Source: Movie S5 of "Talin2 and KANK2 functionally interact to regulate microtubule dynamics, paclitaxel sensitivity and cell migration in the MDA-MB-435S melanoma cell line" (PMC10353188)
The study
The authors work with the human melanoma line MDA-MB-435S, which adheres mainly through integrin αVβ5. They knock down the adhesion proteins talin1 and talin2, and KANK1 and KANK2, proteins of a family that can connect adhesions to microtubules, and test microtubule behaviour, paclitaxel sensitivity and migration.

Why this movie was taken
It is one of a set of films, with control and other knockdowns, used to measure the velocity of microtubule growth by manually tracking tips. The cells (435S-EB3) stably express EB3-Dendra2 (green), which binds the growing tips of microtubules. They were transfected with talin2-specific siRNA and imaged live 48 h later in a glass-bottom dish. Single panel, confocal, 63× objective with 3.5× zoom. According to the methods, one image every 13 s for 5 min per cell; no clock is printed. Scale bar 8 µm. In the last frame the lower part is black with no image.

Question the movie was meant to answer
How do growing microtubule ends move, and how fast, in cells treated with talin2 siRNA?

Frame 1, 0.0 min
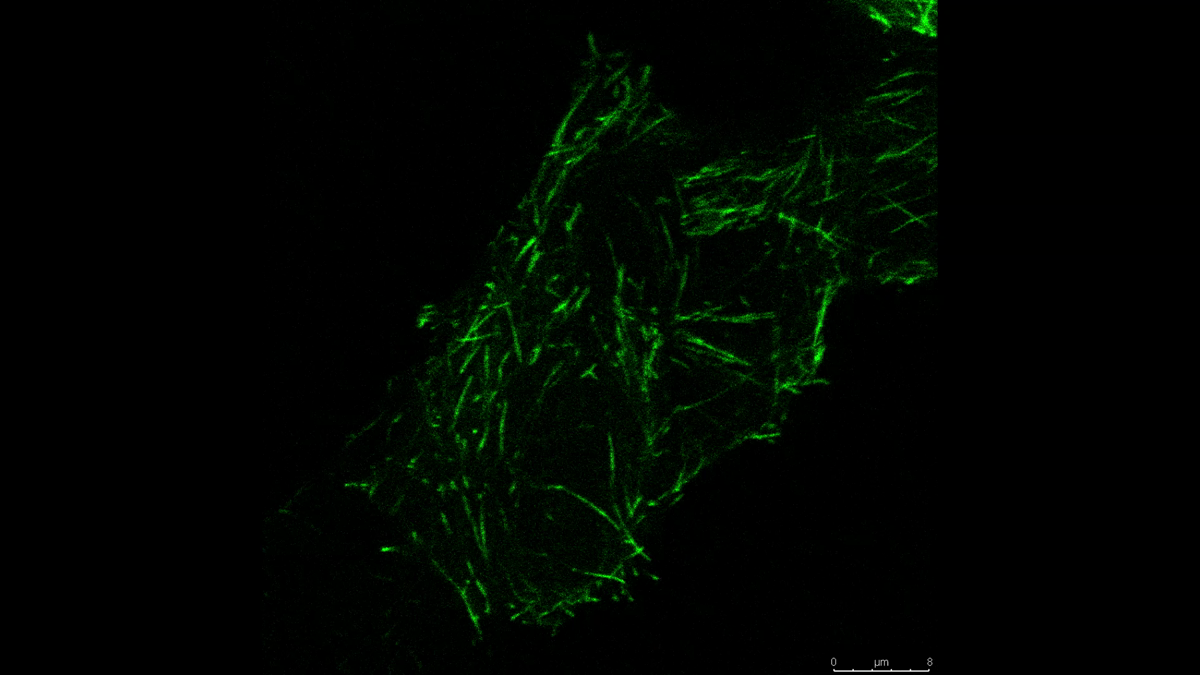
The system is the growing microtubule array of human melanoma cells that attach to the dish mainly through integrin αVβ5. Microtubules lengthen as GTP-tubulin adds at their plus ends; EB3 recognises the recently added lattice and lets go as it matures, so EB3-Dendra2 normally forms a comet that marks growth and fades when growth stops. Talin links integrins to actin and can recruit KANK proteins, which in other cells connect adhesions to the cortical complexes that capture microtubule tips. The experiment asks how tips advance after talin2 siRNA; the extent of knockdown cannot be judged from this movie.

At the start the cells are spread and polymerising many microtubules at once. More than one cell is in view: a much brighter neighbour reaches into one corner, and a process packed with EB3 streaks enters from the side and ends bluntly beside the main array, so it may belong to another cell. EB3 streaks also run lengthwise through the tapering protrusion and along the flank, and short ones cluster at the margin, where tips meet the cortex. The sparse oval regions probably include a nucleus. Many streaks reach 4–6 µm, longer than the 1–2 µm comets typical of other cells, so EB3 probably also coats some older lattice, perhaps through overexpression, although bundled or overlapping microtubules could contribute. A single frame gives neither direction nor speed, and any effect of talin2 loss needs the control films.

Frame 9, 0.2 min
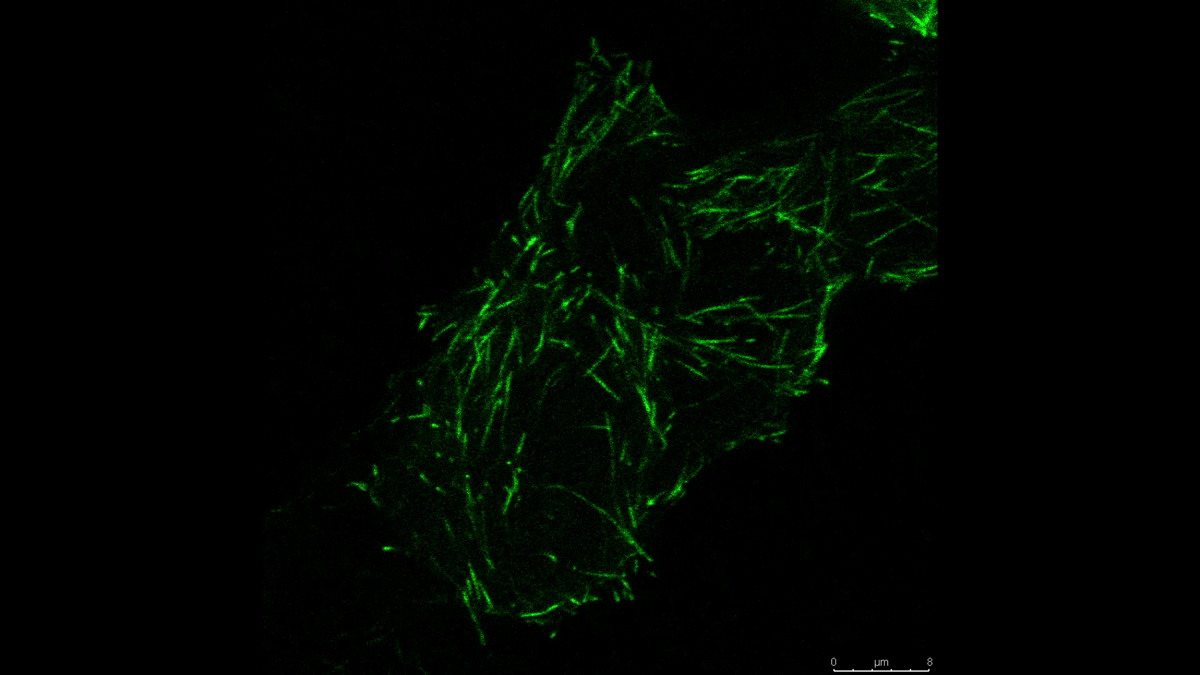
The microtubule array keeps growing and turns over quickly while the cell holds its shape: within about 13 s most interior EB3 streaks have moved, disappeared or been replaced, but the cell outline is nearly unchanged. The clearest candidates for tip advance lie in the fan that spreads from the cell centre toward the concave flank, where the leading ends now sit about 3 µm nearer the margin. If these are the same tips, they grew at roughly 14–17 µm/min, an ordinary rate for mammalian interphase cells; but a step that long approaches the spacing between streaks, so some pairings could be wrong.

Along the flank, EB3 persists in much the same places, probably because tips slow there or new ones keep arriving. A long curved microtubule near the lower edge stays labelled along much of its length with little net tip advance, which supports some EB3 remaining on older lattice. Whether talin2 siRNA alters any of this cannot be judged without the control.

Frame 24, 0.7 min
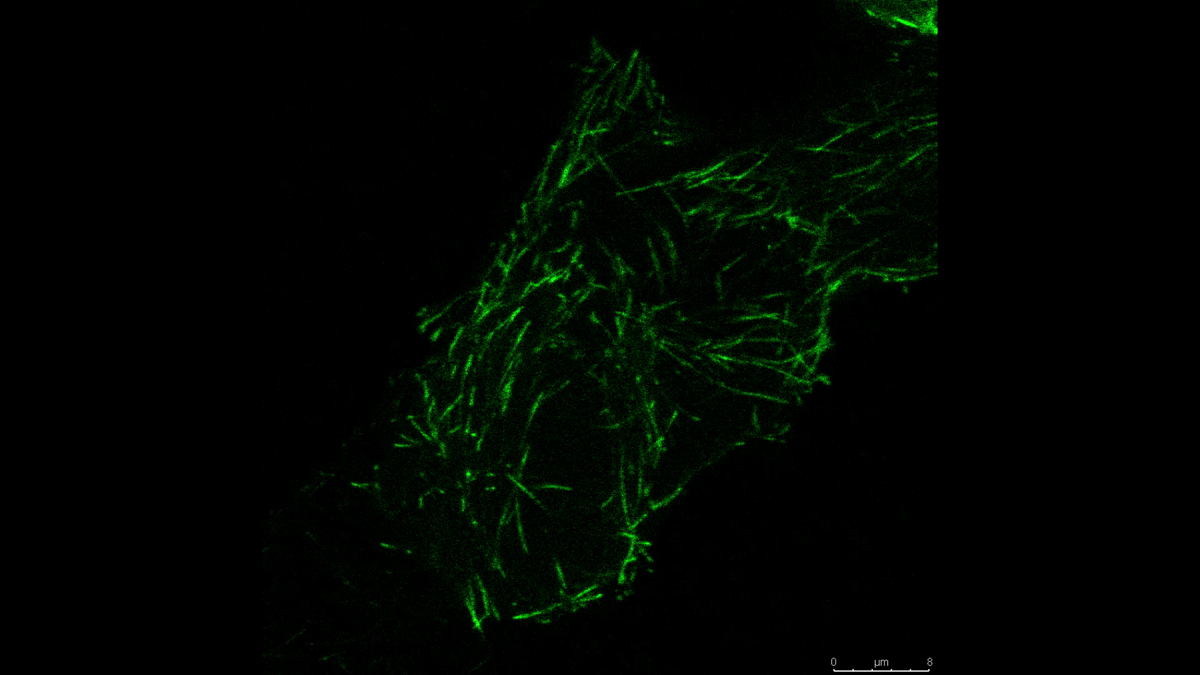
Growing tips keep crossing toward the margin, and one can now be followed with more confidence. In the fan toward the concave flank, a streak on the lower side advances in two consecutive steps along nearly one path, about 7 µm in 26 s. That is roughly 16 µm/min, which supports the earlier estimate. Growth is not all toward that flank: from the blunt end of the process that enters from the side, one tip runs about 3 µm farther over the sparse region in 13 s, opposite to the fan. Its microtubule probably comes from the neighbouring process, not from the array that makes the fan.

The long curved microtubule near the lower edge fades and is gone by now, so its labelling was transient. EB3 may linger on older lattice but is then lost, unless the microtubule left the focal plane. Near where it pointed, EB3 gathers into a cluster along the margin, probably from several tips arriving and bending along the cortex. Beside the lower oval, several short streaks now point away from one place, an early sign of a second site from which microtubules spread. Arrival at the margin therefore still occurs after talin2 siRNA, though its efficiency relative to control is unknown.

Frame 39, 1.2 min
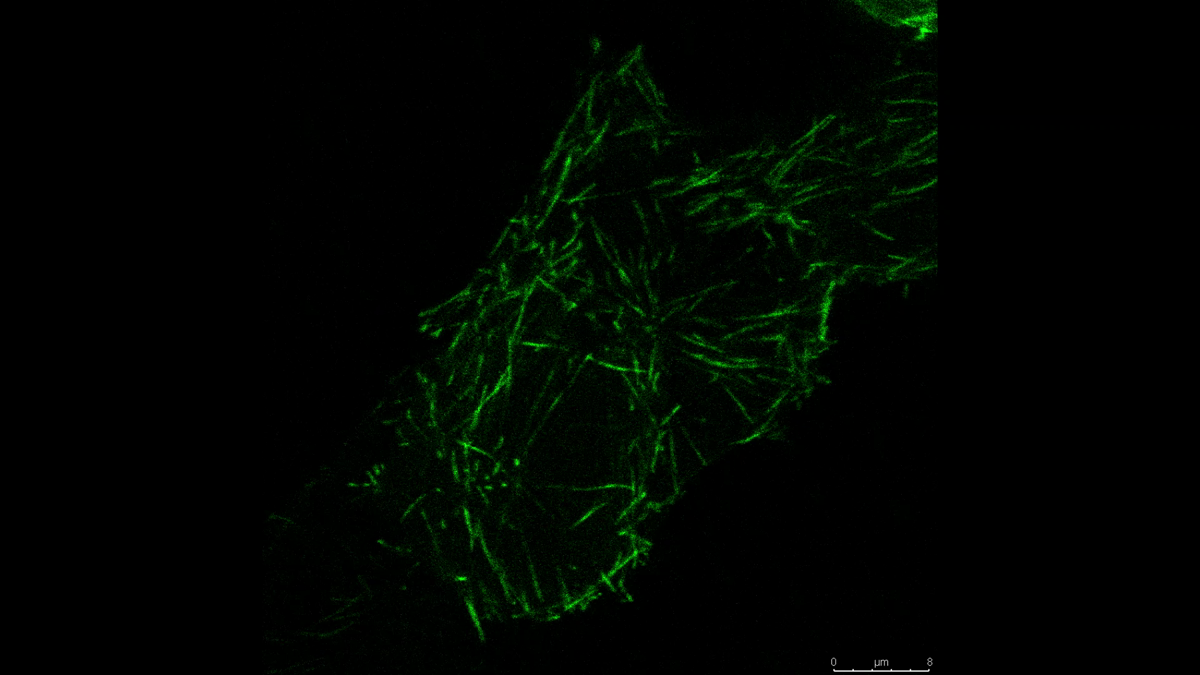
The microtubule arrays keep renewing themselves at a steady pace, and some tips now show how growth ends. One tip leaves the streaks beside the lower oval and crosses it toward the concave flank in two nearly equal steps, about 5 µm in 26 s, or roughly 12 µm/min, somewhat slower than the fan tip measured earlier. The tip that came out of the neighbouring process runs about 4 µm more in 13 s, across the sparse region to the bundle along the opposite flank, and then goes no farther while the EB3 behind it fades to a faint line. That fits lattice maturing once growth stalls, perhaps through contact with the bundle or with the edge of another cell.

Streaks also converge more clearly on a point near the centre of the field, with growth fanning from it, so it is probably a microtubule-organising centre. Spots and short streaks cluster at the other site, beside the lower oval, from which the crossing tip came; it may be a second centre. EB3 still lines the lower margin, but these few tracks cannot reveal a talin2 effect without controls.

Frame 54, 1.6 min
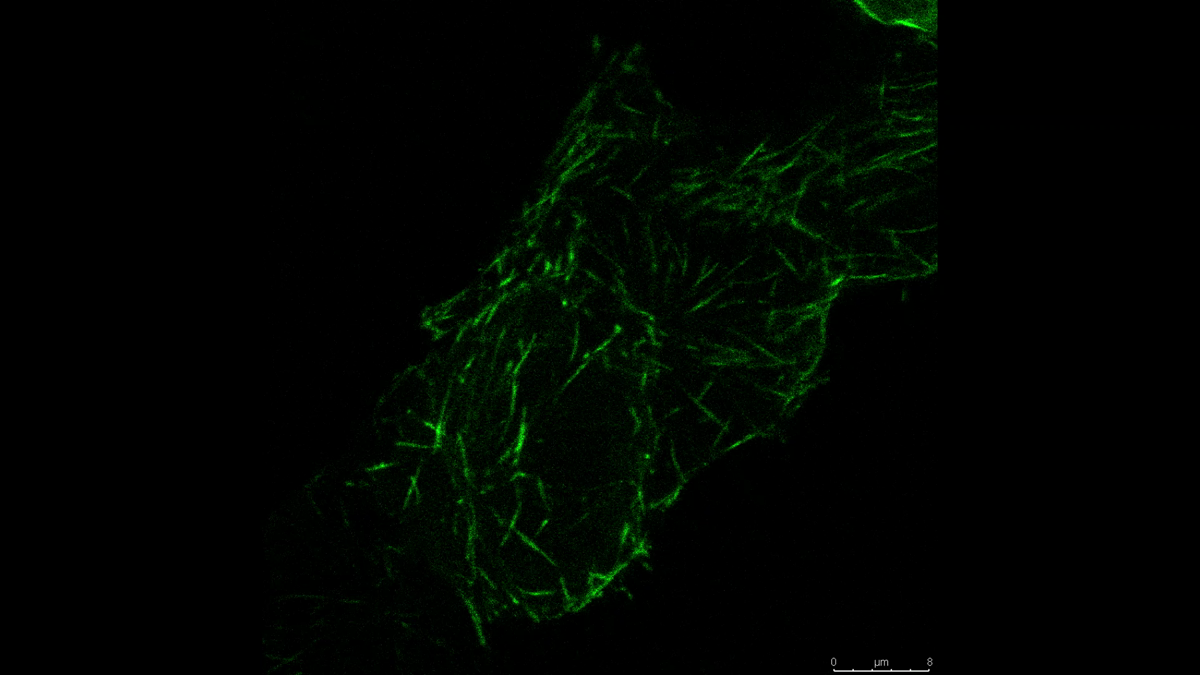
Microtubule growth continues in all the arrays at about the same rate, and tips change course or lose EB3 where they meet obstacles. The tip that crossed the lower sparse oval region reaches the EB3-rich bundle on its far side. Its microtubule then appears bent there, and its label is nearly gone one step later. This again fits EB3 leaving the lattice as growth stalls, though the tip could instead have joined the bundle. Nearby, a streak heading for the lower margin advances about 3.5 µm in 13 s, or roughly 16 µm/min, matching the earlier fan tip.

Above the oval, a streak now has its strongest EB3 at the end nearer the first organising centre, with a faintly labelled track behind. That is the pattern expected of a plus end growing across from the site beside the oval. At the corner where the concave flank meets the neighbouring process, EB3 now lines the process's lower edge, probably from several tips bending along the cortex. EB3 in the fan has fallen by about a fifth since the start while label around the lower oval has hardly changed; a local focus shift, bleaching or less growth there could each contribute, so it need not mean fewer growing tips.

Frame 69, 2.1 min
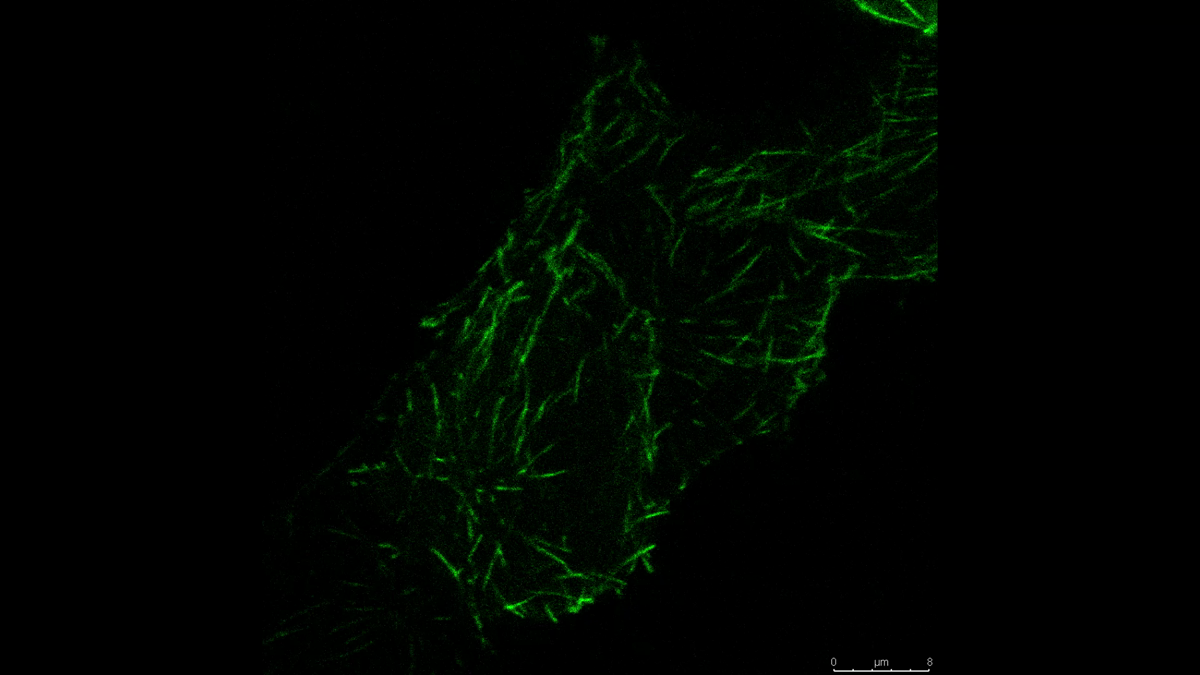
Growing tips continue to reach the cortex, but EB3 does not stay there: along the flank below the fan, the bright streaks lying on the margin shrink to scattered spots within 26 s while the cell edge holds its place. The cluster at the lower margin also breaks up and is replaced by differently angled streaks. Persistent cortical labelling therefore probably reflects renewed arrivals, with each tip losing EB3 as it stalls or shrinks. The tip heading for the lower margin advances another 2.5 µm or so in 13 s, about 12 µm/min, then becomes hard to separate from labelled microtubules there.

Beside the lower oval, streaks now spread clearly from a second focus, which is probably another organising site. Two short ones diverge from it over the oval; if they are the same tips in successive scans, they advance only about 1.5 µm in 13 s, so growth rates probably vary between neighbouring microtubules. The streak over the upper oval splits into segments along a bent track, so it cannot be followed as one tip. None of this can be assigned to talin2 loss without the control.

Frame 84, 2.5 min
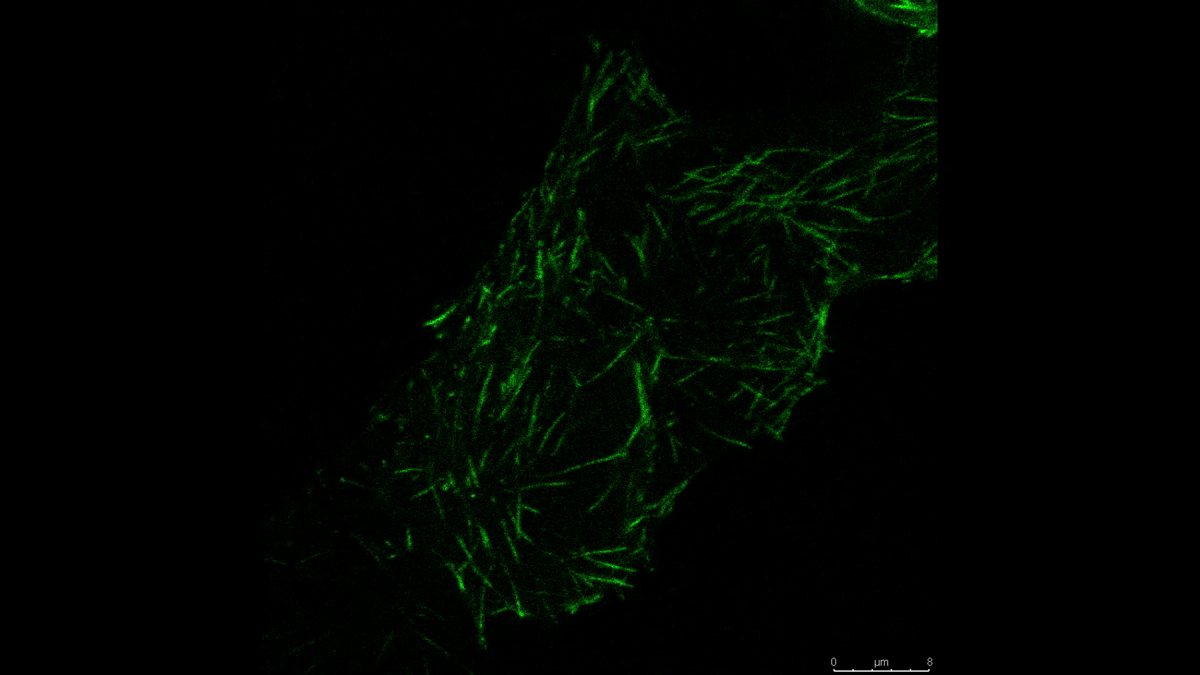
Tips growing side by side across the lower oval now behave differently. One advances about 2.6 µm and then 2.8 µm in successive 13 s steps, roughly 12–13 µm/min, and reaches the EB3-rich bundle on the far side. There its label meets a sharply kinked, bright line. About 8 µm of that line lies beyond the meeting point, more than the tip could add in the same step, so most of it is probably another microtubule or older lattice, not the tip's own deflected path. The streak just below it starts at a similar pace but then advances only about 1.2 µm in 13 s, slowing with no visible obstacle.

Above the oval, a streak lengthens by about 3.7 µm at the end facing the first organising centre while its other end stays put, as expected of a plus end growing away from the focus beside the oval.

Short streaks and spots radiate from that second focus on several sides, just as the fan does from the first. Two organising sites that both send tips outward suggest two touching cells, with the bundle marking their boundary, although one cell with two sites is possible.

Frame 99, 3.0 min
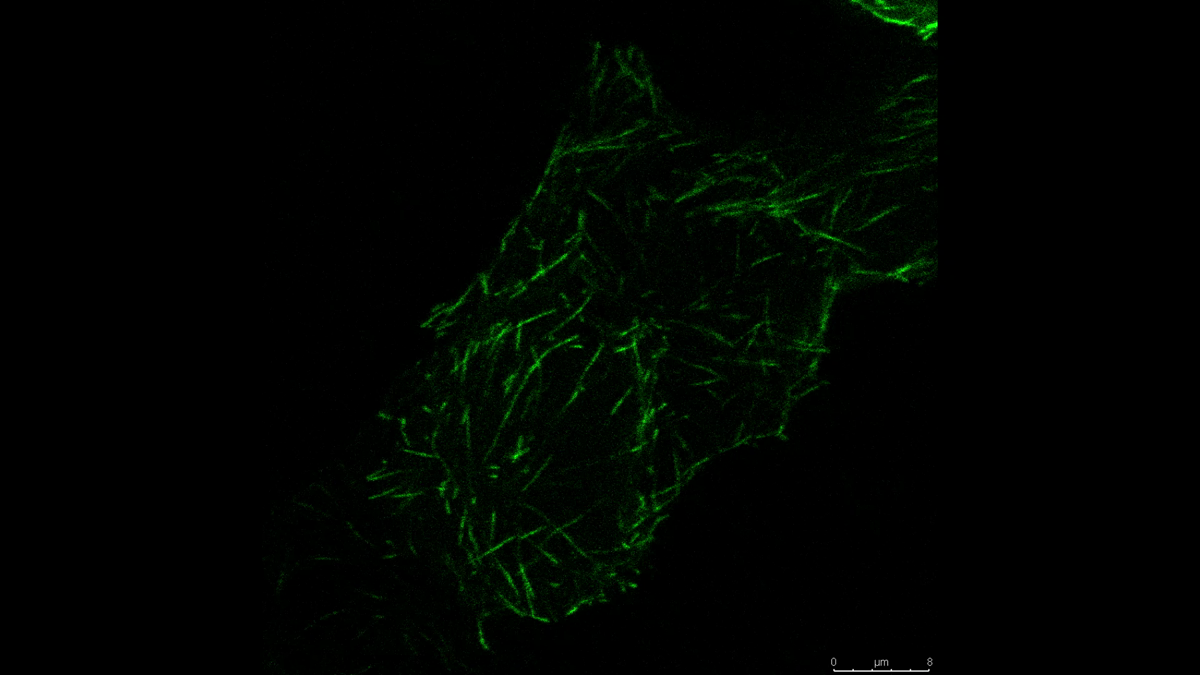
Growing tips keep radiating from the second focus beside the lower oval in several directions, so it is probably a true organising site. One tip heads away toward the lower margin, advancing about 2.8 µm and then 2.7 µm in successive 13 s steps, or 12–13 µm/min; a neighbour growing more steeply toward the same margin moves 3–4 µm per step, or roughly 14–17 µm/min. On the opposite side, a streak over the oval advances about 2 µm toward the first focus while its rear loses EB3. Tips thus leave this focus on all sides, which favours two touching cells, though one cell with two organising sites remains possible.

At the putative boundary, the kinked line loses most of its EB3 within 26 s, but part of its track stays faintly visible in place. That fits lattice ageing after growth stalls better than immediate depolymerisation. Elsewhere, EB3 newly lines part of the concave margin, probably from tips turning along the cortex.

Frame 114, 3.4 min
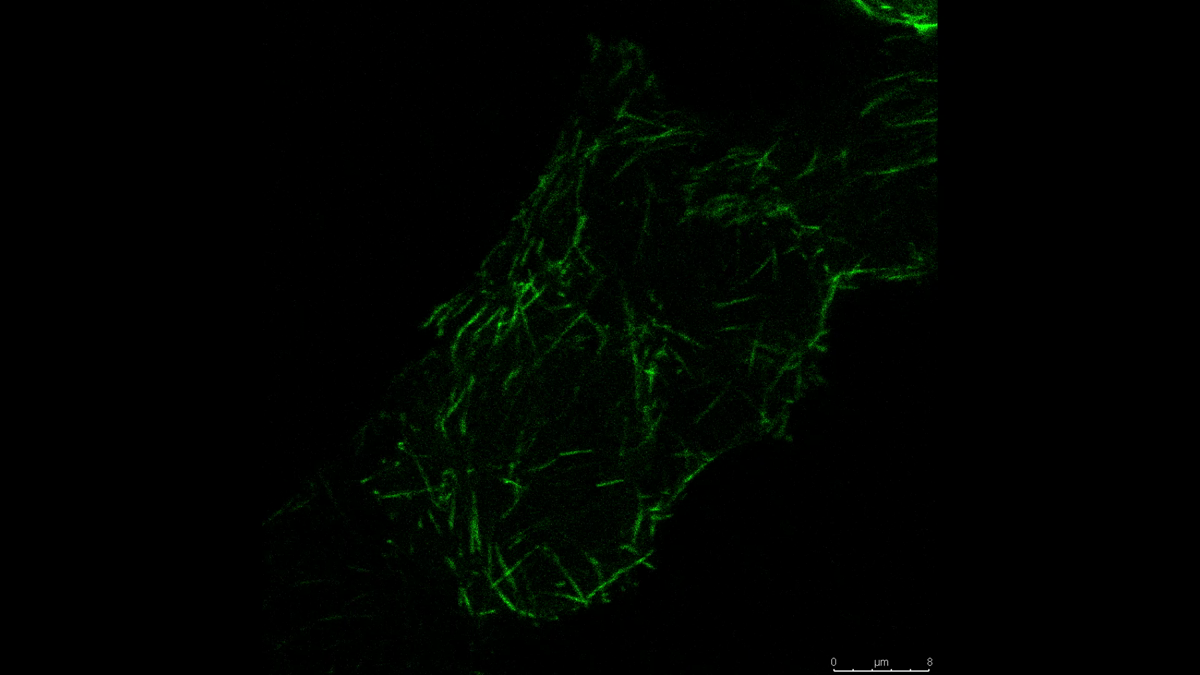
Microtubules keep growing outward from the second focus while EB3 clears from older tracks over the lower oval. From just below that focus, a streak extends its leading end about 2.7 µm in 13 s toward the lower margin, roughly 12 µm/min like its earlier neighbours. EB3 stays along the path behind it, although two parallel microtubules could contribute.

Over the oval, a curved labelled track more than 10 µm long breaks into faint fragments within 13 s and is nearly gone by now. That is too much lattice for one tip to have added in a single interval, so EB3 probably marked older lattice or several tips in line, then dissociated. Two short bright streaks have newly appeared there, one trailing faint label toward the focus. They are probably tips growing toward the putative cell boundary, or ones entering the focal plane.

EB3 now lines a longer stretch of the lower margin, and the cell outline barely changes, so this renewal does not require visible edge movement.

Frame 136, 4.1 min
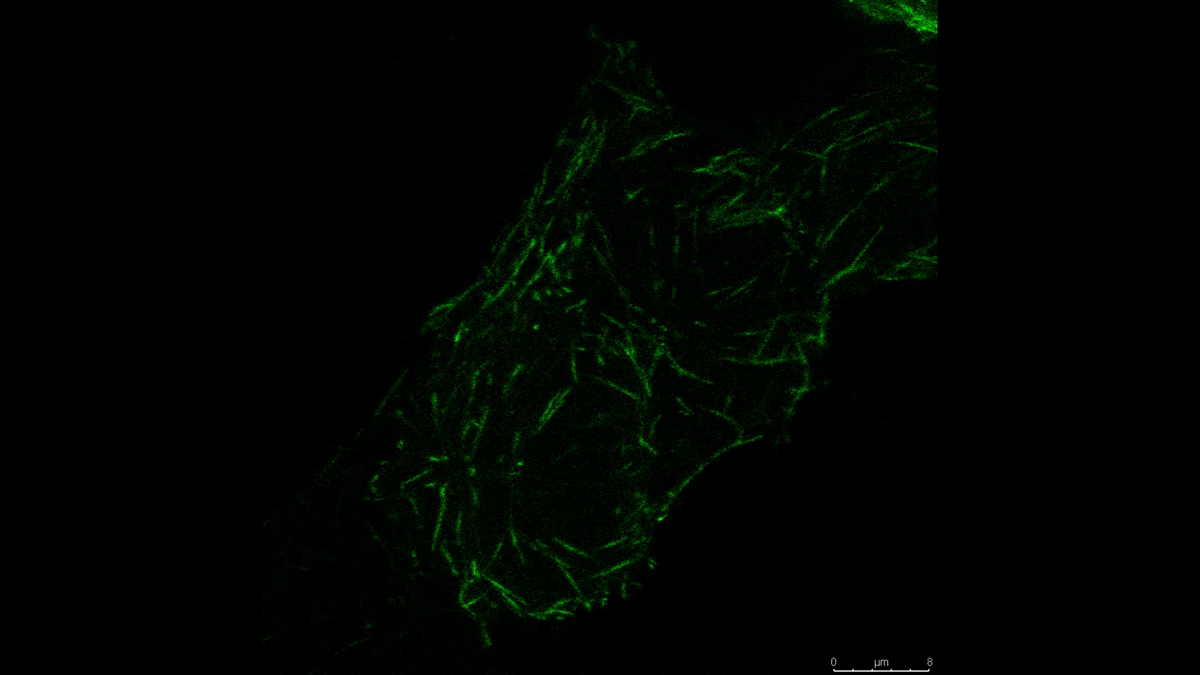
The two short streaks over the lower oval do prove to be tips growing from the second focus toward the putative cell boundary. One advances about 3.4 µm in 13 s, roughly 16 µm/min; within the next 13 s only faint label reaches the boundary, and it is now gone. Its neighbour covers only about 1.7 µm while dimming, then vanishes. Growth therefore probably stalls there and EB3 leaves as the lattice matures, although depolymerisation or a focus change could also remove the signal.

Above them, another streak approaches the boundary more slowly, about 2 µm per 13 s, or 8–9 µm/min. A bright streak along the upper oval advances nearly 3 µm, then only about 1.2 µm as it splits into two parallel strands, so some streaks contain more than one microtubule.

Along the concave margin, EB3 now forms a nearly continuous line of about 10 µm, probably from tips growing along the cortex.

